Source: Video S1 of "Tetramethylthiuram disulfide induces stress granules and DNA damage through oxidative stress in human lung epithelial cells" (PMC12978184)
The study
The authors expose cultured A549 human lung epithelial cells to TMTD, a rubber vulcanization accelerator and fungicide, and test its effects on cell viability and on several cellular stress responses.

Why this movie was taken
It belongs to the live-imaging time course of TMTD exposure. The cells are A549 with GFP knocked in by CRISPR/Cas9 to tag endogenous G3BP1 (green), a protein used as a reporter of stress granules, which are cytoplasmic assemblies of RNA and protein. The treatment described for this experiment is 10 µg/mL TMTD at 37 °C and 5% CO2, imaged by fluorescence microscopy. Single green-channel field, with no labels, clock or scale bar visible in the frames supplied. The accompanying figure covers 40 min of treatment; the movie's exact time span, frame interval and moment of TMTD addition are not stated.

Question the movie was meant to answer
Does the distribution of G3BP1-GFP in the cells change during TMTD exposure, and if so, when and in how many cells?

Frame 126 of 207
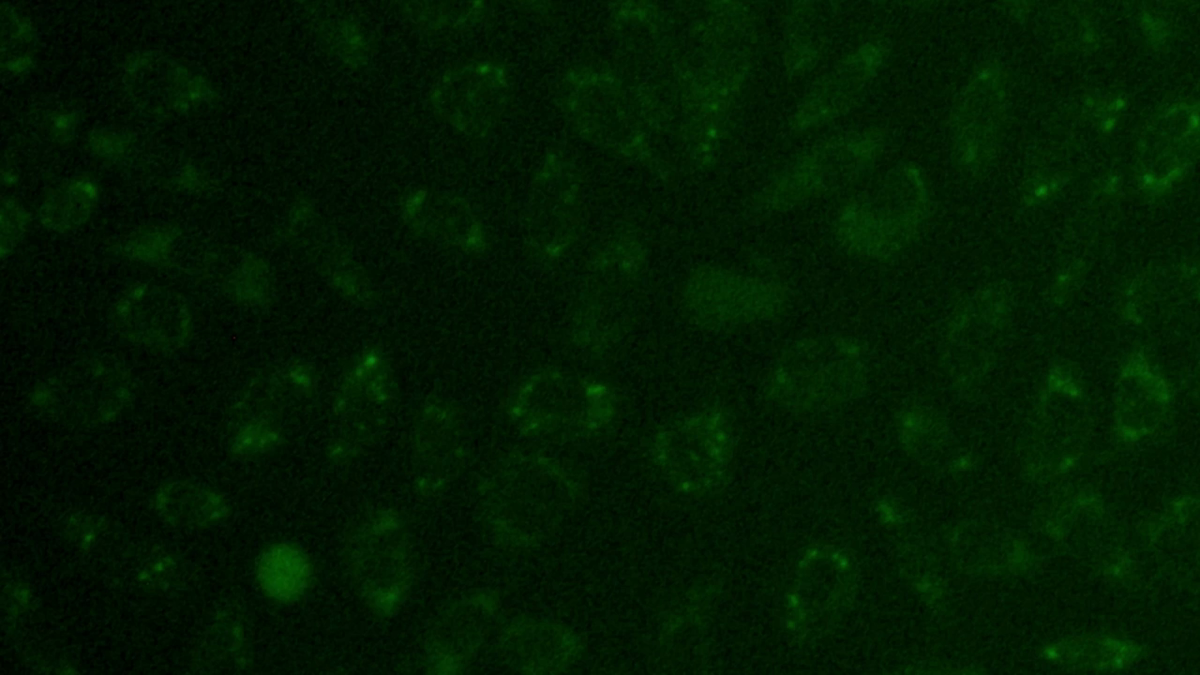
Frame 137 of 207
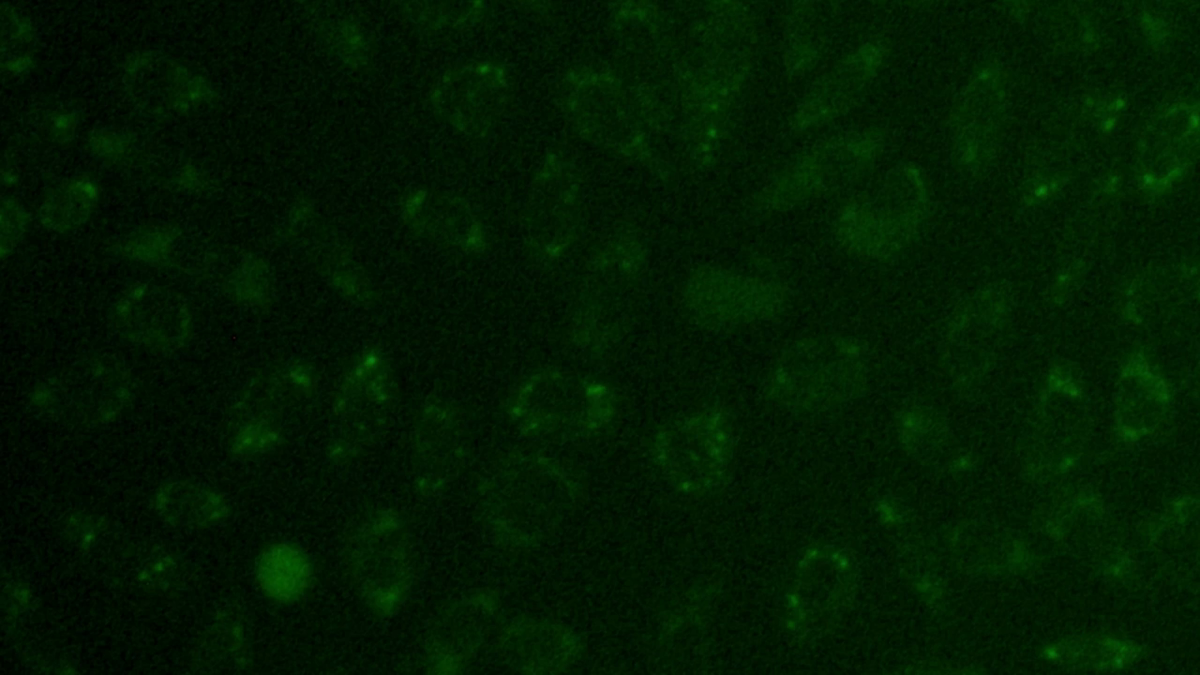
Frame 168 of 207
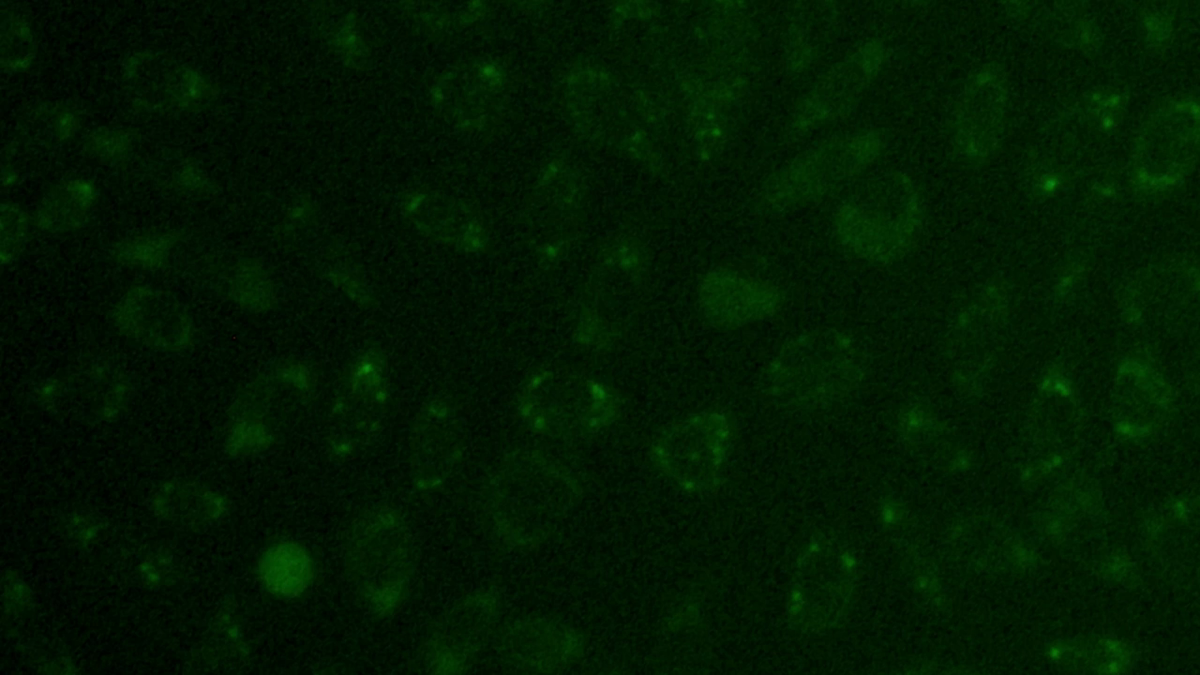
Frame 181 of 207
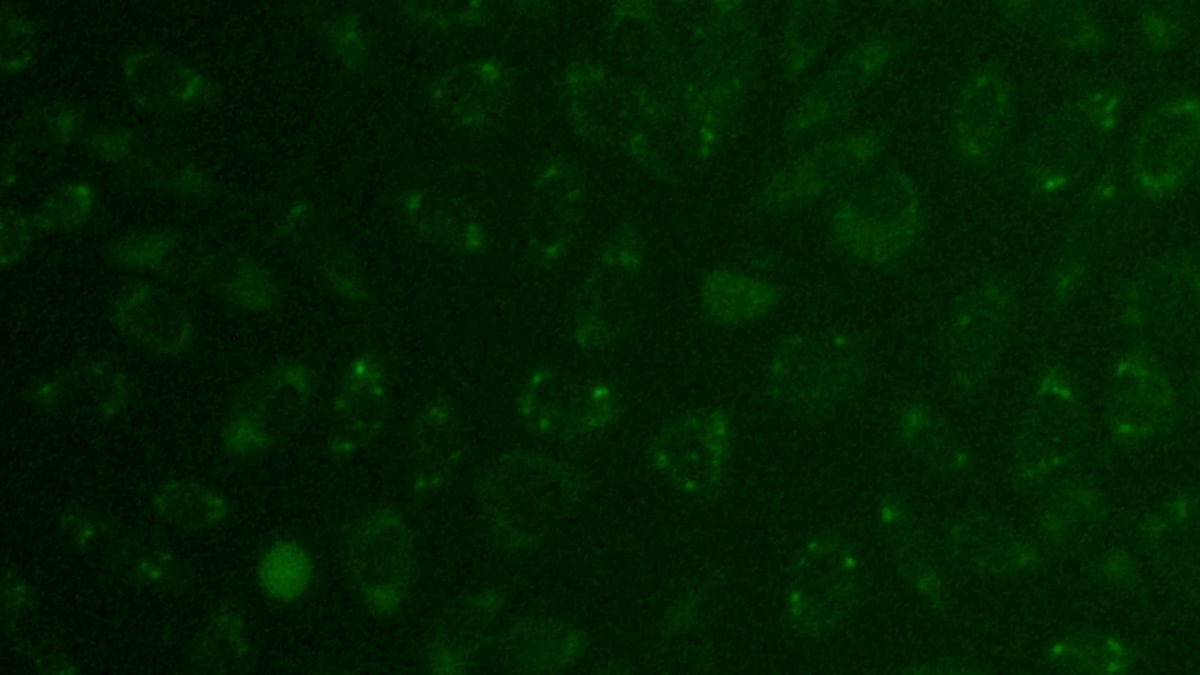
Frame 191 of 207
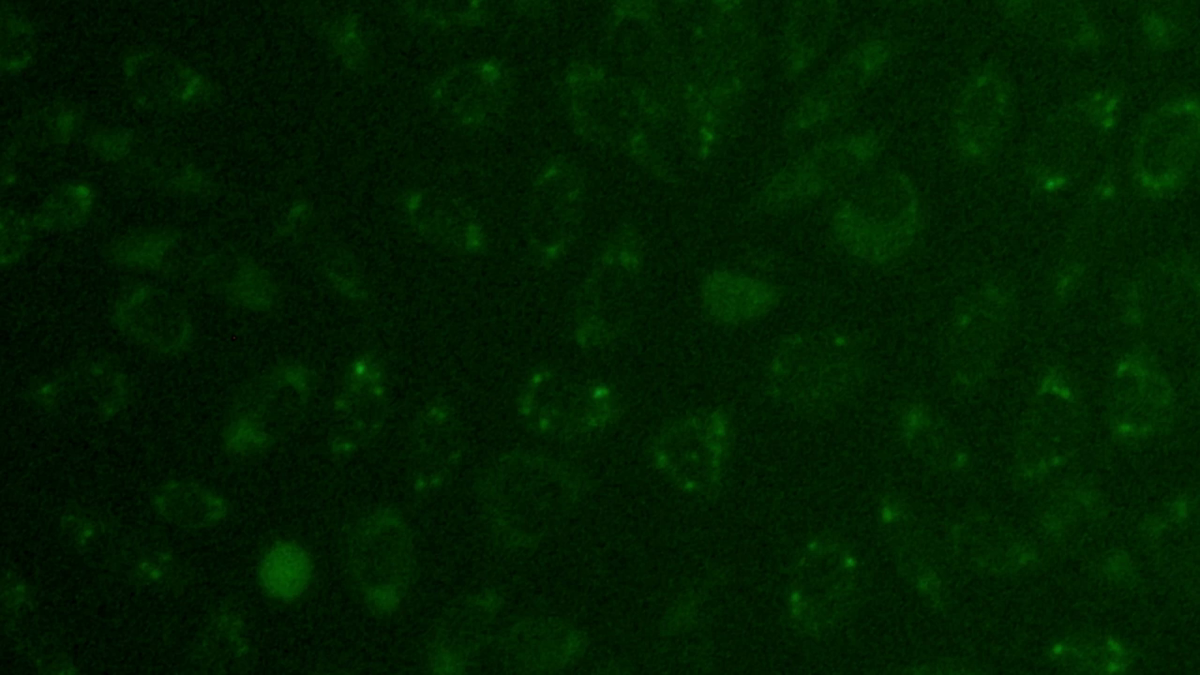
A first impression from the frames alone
A cell loses nuclear exclusion of G3BP1 and contracts to a wedge without forming foci. Seen: the dark nucleus is clear through about frame 105, mostly filled by 117-122 and nearly even by 126. The cell then shortens stepwise into a compact wedge with a small point and never shows clear foci. Neighbours keep dark nuclei at the same time points, so a field-wide focus change is a poor explanation. Established: G3BP1 is mainly cytoplasmic, so mixing fits nuclear envelope breakdown at mitotic entry or a failed nuclear barrier. Inference: prophase/prometaphase entry during exposure is attractive because another cell in the field divides. Against it, the cell does not become round or bright like the metaphase cell. The alternative is a non-granule injury path in which the nuclear barrier fails before granules can form.

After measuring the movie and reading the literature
One granule-free cell's nucleus fills, then it contracts
During exposure to a rubber chemical, one lung cell of the twelve measured, which made no visible stress granules, let a normally cytoplasmic protein fill its nucleus within two time points and then contracted without measurable loss of it; starting to divide is the likeliest cause, but this was not tested.

G3BP1 is a cytoplasmic protein, so an interphase A549 cell normally shows a dark nucleus. In this field many cells gather G3BP1 into granules during TMTD exposure. One central cell does not, and the first reader's description of it holds: 1 of 12 measured cells fills its nucleus fully and then contracts.

What would prove a cause cannot be tested here: the file has no DNA, lamin or viability marker, no z-stack, no untreated movie and no later frames.

What is seen: the movie has only 15 distinct images. The nucleus is dark in image 8, half filled in image 9 and level with the cytoplasm in image 10. With one fixed-region method for all cells, the ratio rises by 0.48 in this cell and by -0.36 to +0.16 in the other eleven. It then shrinks by a third while its total signal stays the same and its outline becomes rounder. No foci exceed the noise. Two results narrow the claim: a granule-bearing cell (n7) shows a slower, partial nuclear rise to 0.71, and another (n1) shrinks by 41% without filling. Contraction is therefore not special; fast, complete filling is.

My best explanation is mitotic entry, at about 65%. When the envelope opens in human cells, cytoplasmic protein floods the nucleus in minutes as the cell rounds (PMC5778756). Conserved signal fits an intact, thickening cell, and n1 loses a third of its signal on shrinking. Another cell in the field is dividing. Against it, the paper's own blots show strong DNA damage signalling by 20 min at this dose (Fig 4C), which normally delays mitotic entry; the cell stays a wedge about half as bright as the metaphase cell; and no chromosome shadow is resolved. Matching Fig 2C to the movie suggests about 5 min per image, so filling comes at about 35-45 min, after that damage signal. Barrier failure in an injured interphase cell is the main rival, at about 23%; thick cytoplasm over an intact nucleus is next.

The paper does not report the event: its text passages and Figs 2 and 4 treat granules, damage and oxidants, and the Fig 2C crop leaves this cell out. If it is mitosis, only the setting is new. The practical point, untested, is that cells near mitosis may count as granule-negative for reasons unrelated to dose. A DNA dye with a membrane-integrity dye, imaged longer with and without TMTD, would decide.

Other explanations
1. Failed nuclear barrier in an injured interphase cell, then shrinkage: about 23%. For: early DNA damage and ROS at this dose (Fig 4B, C), wedge shape, slow contraction, another shrinking cell (n1) and a partial nuclear rise in n7. Against: target signal is conserved whereas shrinking n1 loses 34%; no blebs; filling is much faster and fuller than in n7.
2. Thick cytoplasm over an intact nucleus in widefield: about 9%. For: the cell thickens; no z-stack. Against: filling (images 8-10) precedes most area loss, and n1, which shrinks 41%, keeps a ratio near 0.4-0.5.
3. Regulated nuclear import of G3BP1: about 2%. Against: even final ratio near 0.9 looks like mixing. 
4. Focus, drift or splice artefact: about 1%. Against: stable registration and sharpness from image 8, dark nuclei in neighbours at the same images.

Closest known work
Nearest: PMC5778756 (opened, passages). Same: a cytoplasmic GFP protein floods the nucleus within minutes at mitotic entry in human cells. Differs: tubulin in HeLa with a chromosome marker, no toxicant. What is left as new is only the setting: one G3BP1-GFP A549 cell under TMTD with no visible granules.
PMC8097338 (opened, passages): DYRK3 promotes stress granule disassembly and dissolution of other condensates at mitotic entry; no nuclear filling of G3BP1.
PMC9138870 (opened, passages): arsenite impairs nuclear import independently of stress granules; nearest to the barrier rival, no barrier collapse or contraction in the passages read.
PMC6322364 (opened, passages): TIAR nuclear foci in late G2/prophase; different protein, no such foci here.
PMC2848580 (opened, keyword search for mitosis empty).
Lead from memory, not found: Sivan et al. 2007 on lack of stress granules in mitotic cells.

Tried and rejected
Frame-level timing: rejected, 15 distinct images only. First crop missed the cell, replaced. Simple mask broke around the dark nucleus; convex hull used (a check failed). Fixed-ellipse total fell from 119k (image 8) to 95k (image 14) and rose to 117k (image 15): it follows the background estimate and neighbouring signal, so it neither confirms nor overturns conservation, which rests on the hull masks. My first comparison mixed a fixed region for the target with a nuclear-minimum method for neighbours, which favours low neighbour values; a check repeats it with one method, and the gap remains but n7, n5 and n8 rise. Area masks failed for the horseshoe cell, n3 and n6, and for n5 at early images, so these have no contraction value. Chromosome-shadow test inconclusive. Horseshoe cell as a second event: its nucleus does not fill (0.34 to 0.36).

